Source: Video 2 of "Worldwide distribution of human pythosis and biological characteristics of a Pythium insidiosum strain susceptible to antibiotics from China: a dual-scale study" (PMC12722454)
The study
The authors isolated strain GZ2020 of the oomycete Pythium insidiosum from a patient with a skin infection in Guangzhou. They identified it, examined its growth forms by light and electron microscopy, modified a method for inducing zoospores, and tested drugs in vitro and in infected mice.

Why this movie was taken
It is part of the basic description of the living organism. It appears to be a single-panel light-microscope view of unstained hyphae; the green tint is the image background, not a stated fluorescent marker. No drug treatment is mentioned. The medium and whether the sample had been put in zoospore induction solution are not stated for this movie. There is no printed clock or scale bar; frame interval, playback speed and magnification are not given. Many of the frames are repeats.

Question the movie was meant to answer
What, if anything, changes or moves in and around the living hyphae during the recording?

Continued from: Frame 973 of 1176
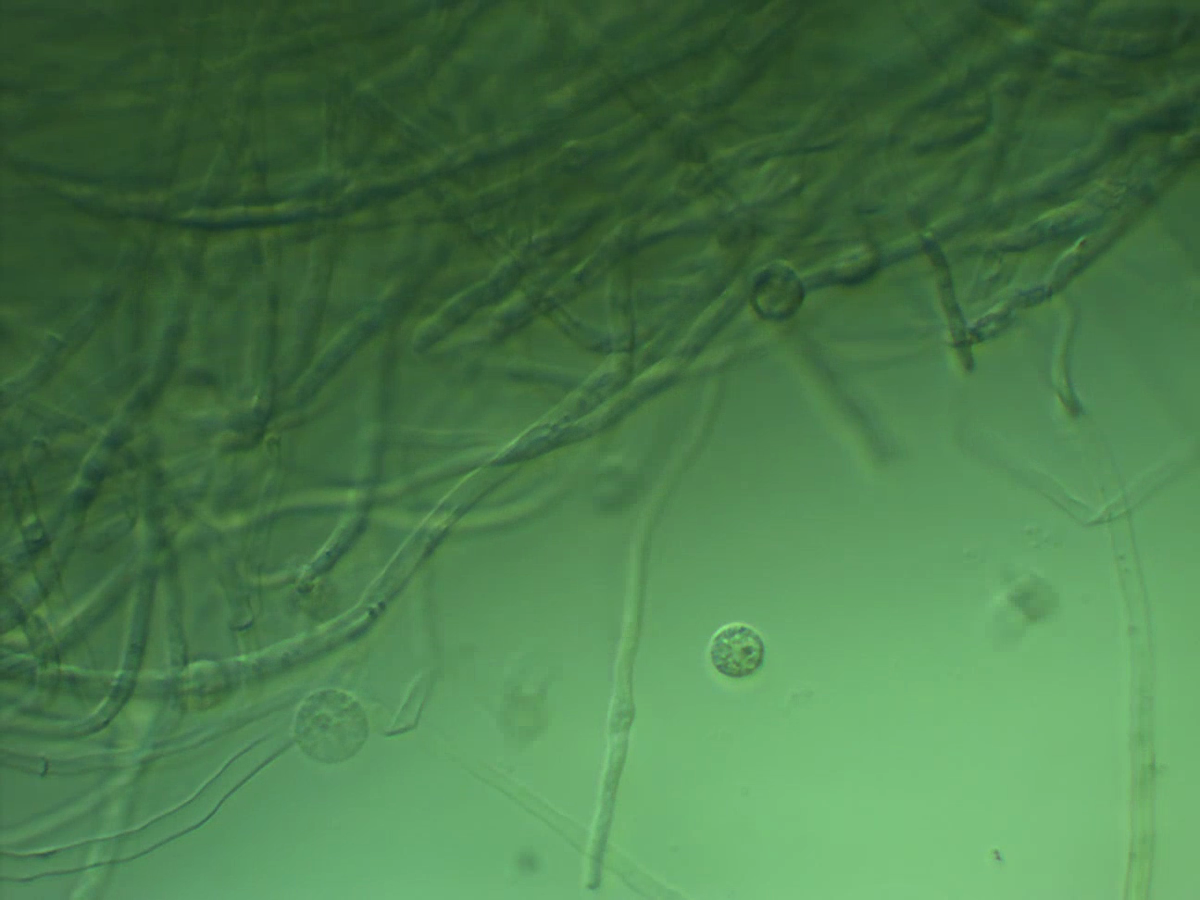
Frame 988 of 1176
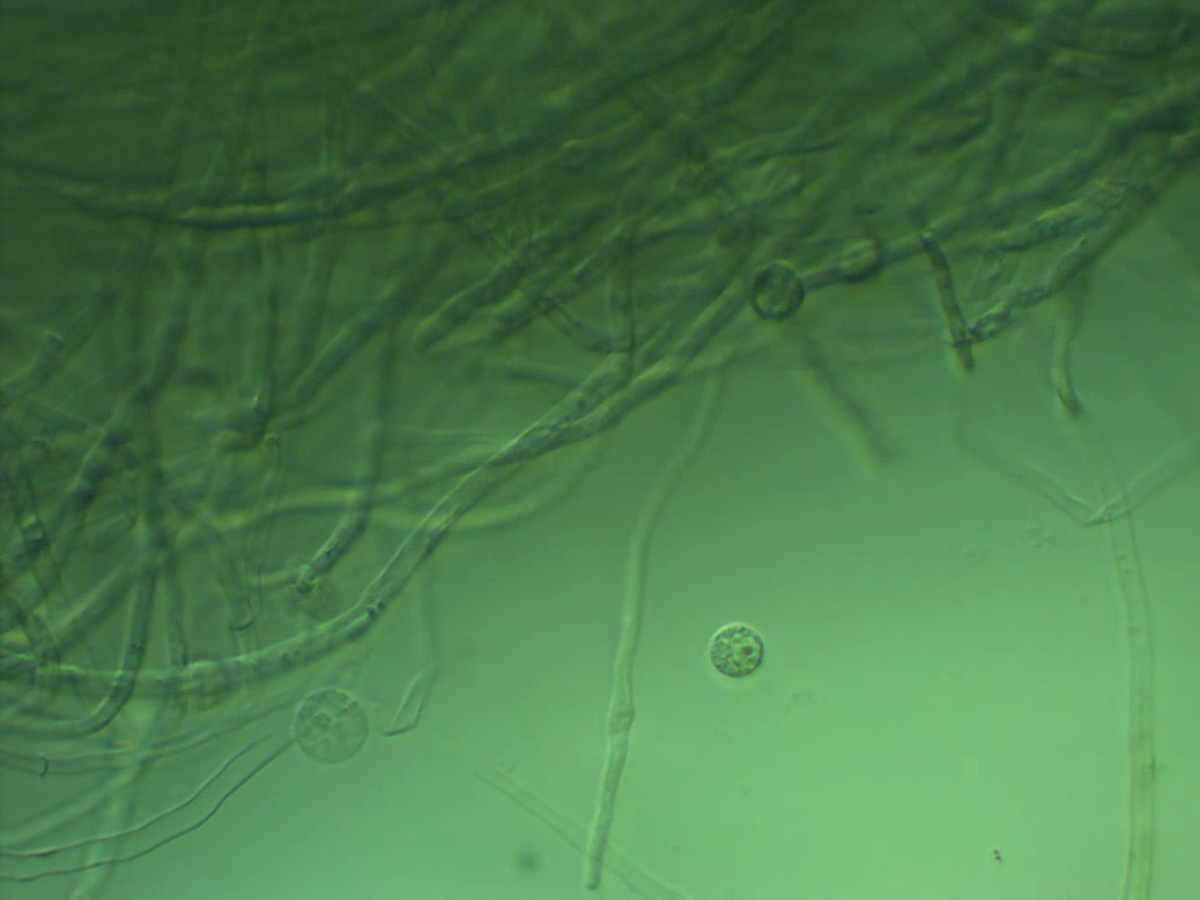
The swimmers run from the open fluid back to the mat's edge, so the burst below the mat ends within a few views. The cell in open fluid draws out into a streak about two cell widths long pointing toward the mat, then into a fainter trace near the short hypha, and by the current frame a smear overlies the base of that hypha. The steps line up, so this is probably one cell on a fairly straight run, though contact with the hypha is not shown.

The cell between the pale granular body and the long hanging hypha moves about one to two body lengths toward the mat, leaves a trace close to the main hypha and fades there. The body near the top of the hanging hypha is already gone. Separate paths among fixed hyphae again suit flagellar swimming. Leaving the focal plane could explain some of these losses.

The bulge beyond the ring-like body holds its place with a rounder, paler centre, as a lodged cell would. The free cell has not germinated, and the pale granular body releases nothing.

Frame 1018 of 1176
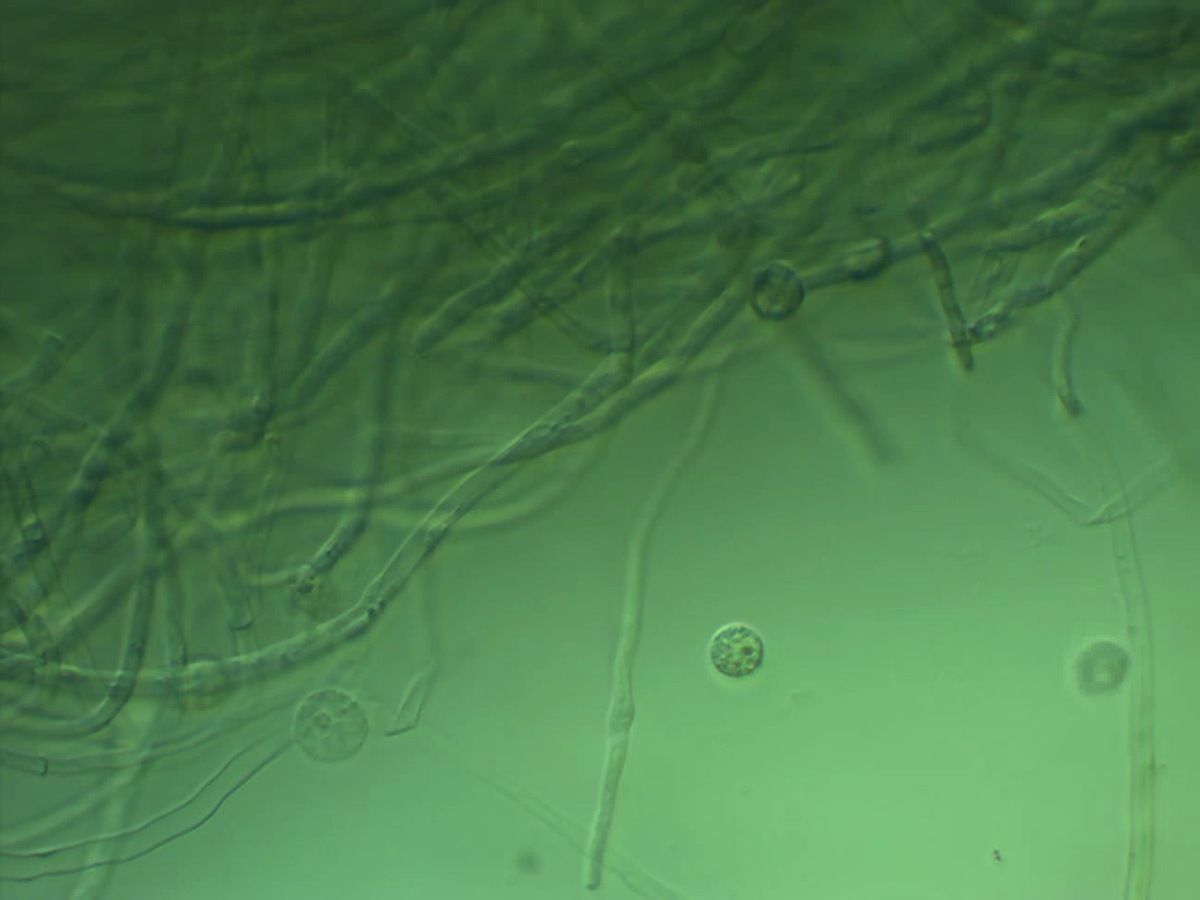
Two cells, probably zoospores, are swimming on separate paths around the right-hand hyphae, and one of them slows almost to a stop. A faint smudge below the short dark hypha is followed by an arcing streak several cell widths long, then by a round body beside the right-hand hypha below the bent filament. This is probably one cell on a fast, curved run. It moves about two body lengths along the hypha, then barely shifts as its outline sharpens into a ring. Because its surroundings keep changing, the pause is real and not repeated video. Known zoospores slow before encysting but also pause and swim on, so settling is not yet shown.

The second cell passes beside the short hyphal tip to its base and fades there, and a faint streak near the edge of view may mark its exit.

The slowed swimmer is about as wide as the free granular cell, which supports reading the latter as an encysted zoospore. That cell has no germ tube, and the pale granular body shows no release.

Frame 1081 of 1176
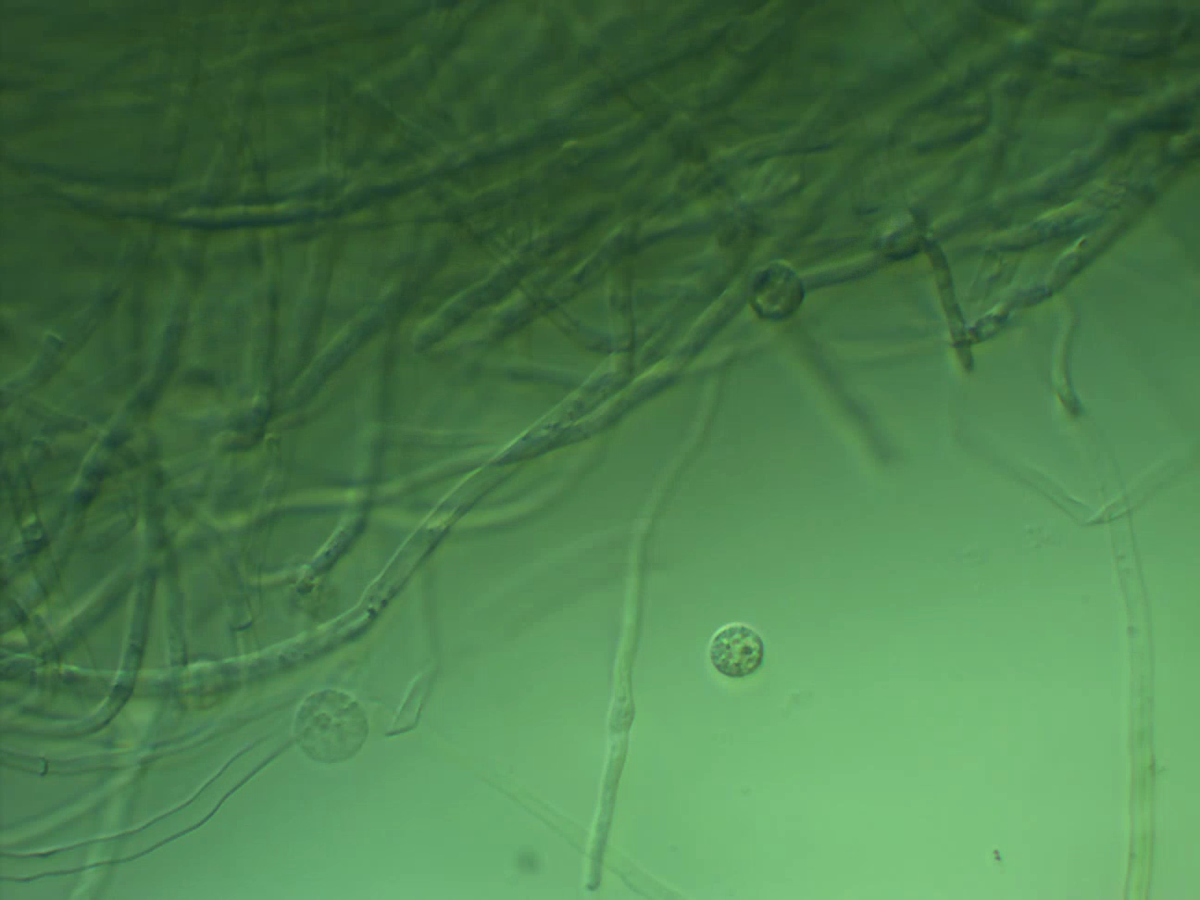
The swimmer beside the right-hand hypha did not encyst: it moves off through the open fluid in short dashes, slows once into a sharply outlined ring, and moves on again. Its successive positions then lead past the stationary free cell, about two cell widths to its mat side, and on to the upper hanging hypha. It lingers near there, and by the current frame a long faint streak lies between that hypha and the main one. This is probably one cell crossing most of the open field with several stops and turns, although a gap in the views near the free cell leaves some doubt. Such stop-and-go motion suits a zoospore still powered by flagella, though none is resolved.

The bulge beyond the ring-like body creeps along the hypha by nearly its own width, rounds up, and comes to rest against the short dark hypha. The hypha it leaves has a smooth outline, so the bulge is a separate cell and not swollen hyphal contents. A zoospore squirming along the surface, perhaps before settling, fits best.

The free cell has not germinated, and the pale granular body has released nothing.

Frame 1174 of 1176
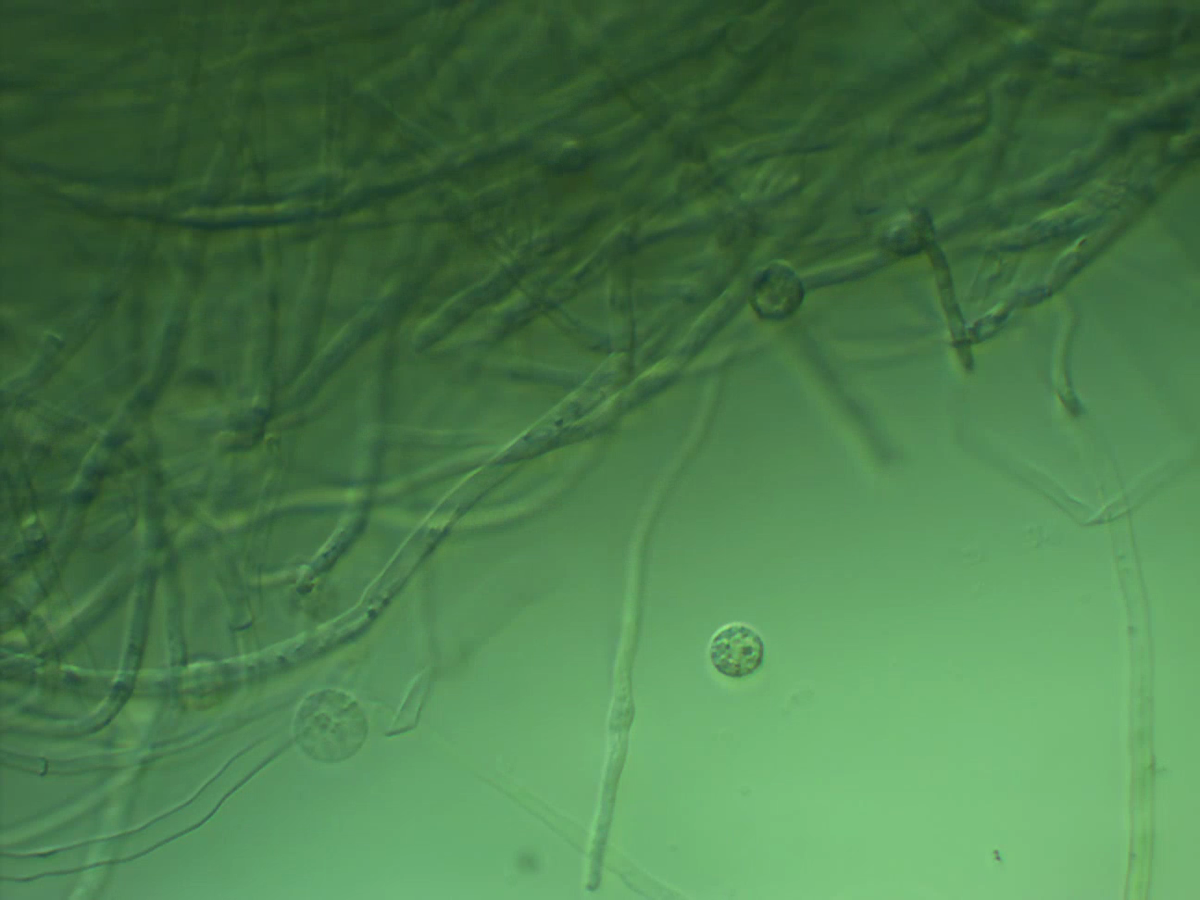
Several motile cells keep swimming until the recording ends. A blurred round body lies near the main hypha's bend, then swimmers leave traces beside the out-of-focus short hypha, including a curved streak several cell widths long near the short hyphal tip. Later streaks cross the upper hanging hypha and the main hypha, and a faint smear remains above the pale granular body, while other bodies move inside the mat. Not all paths can be joined, but fast, curved runs among fixed hyphae still suit zoospores.

Deep in the mat, a rounded body that has wandered slowly about the same area since about frame 557 becomes darker and sharper. It could be a zoospore trapped or settling among the hyphae, though encystment is not shown. The bulge beyond the ring-like body has stopped creeping and sits rounded and granular against the short dark hypha to the end, the best candidate here for a cell beginning to settle.

The free cell's granules rearrange without germination, and the pale body releases nothing. Over the whole movie, swimming around and within the mat and slow, two-way granule transport inside a hypha are the visible activity, with no measurable hyphal growth or observed spore release.

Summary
*Pythium insidiosum* grows as branching hyphae; known from other work, it spreads by biflagellate zoospores that swim, settle and encyst. Here a fixed hyphal mat is visited by self-propelled cells, probably zoospores, though flagella are never resolved. Frame numbers are the only time base. Swimmers are present from the first frames, at the right-hand hyphae and, for most of the movie, inside the mat. The open fluid is nearly empty between about 200 and 470, then holds a swimmer in most views from about 500 on, with two or three at once (529–543, 959–975). They run, turn, pause and dart away; one waits over the hanging hypha from 591 to about 705 and leaves as another arrives. Two cells reach the short dark hypha by about 815: one soon swims off, while the other probably forms the bulge seen from 821, which creeps along the hypha (about 1019–1073), rounds up and stays. Inside the main hypha one dark granule travels about four hyphal widths by 911, fastest after about 790, while others move the opposite way. Tips do not measurably extend, the free round cell does not germinate, and no spore release is seen.

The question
The movie answers this well for movement and poorly for identity. Around the hyphae, cells change course and leave while hyphae, the free cell and a small speck stay put, so drift is excluded. The paths at 719–797, 827–885 and 1005–1071 can be followed across successive views and are the best evidence. Their runs and turns resemble the run-and-tumble swimming of *Phytophthora* zoospores (PMC11554144). The paper's other movie (Video S1) shows a discharge vesicle breaking up into zoospores that look alike and, if the magnification is the same, are about as wide as these swimmers and the free cell. This supports the zoospore reading without proving it. Within the hyphae, granules of the main hypha move slowly in both directions while dots along the right-hand hypha stay still. The supplement titles Video S2 as flow of protoplasm within the hypha; if this file is that video, the flow is slow and uneven, not a uniform stream. Growth is not detected, which without a time scale does not mean the hyphae are inactive. The movie does not establish where the swimmers came from or whether any encysted. Each view is repeated for about six frames, so true speeds cannot be given.

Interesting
1. Granules in the main hypha move in opposite directions and at different rates: the leading one speeds up several-fold after about 790 and meets a neighbour coming the other way. This could mean transport of single granules along the cytoskeleton. In *Phytophthora palmivora*, nuclei can move with or against the cytoplasmic flow, with microtubules involved (PMC6775453). Confidence is moderate for two-way movement, low for the mechanism. Time-stamped tracking with actin or microtubule inhibitors would test it.

2. The pale body where a slender filament appears to end is probably not a typical discharge vesicle. It is only about 1.4 times as wide as the free cell, whereas the vesicle in Video S1 is about four zoospores across. Its altered contents after about 943 coincide with a focus shift, so they are not evidence of cleavage. A vacuolated swelling, an old cyst or a small vesicle remain possible. Confidence is low; focus stacks and nuclear and wall stains would separate these.

3. The bulge (821–1174) is probably a zoospore that lodged on a hypha, squirmed along it and rounded up. Confidence is high that it is a separate cell, because the hypha is smooth before it comes and behind it as it moves, but low that it is encysting. Flagellar labelling and a live cellulose-wall dye would show flagellar loss and wall formation; counting settlement on hyphae against inert fibres would test attraction.

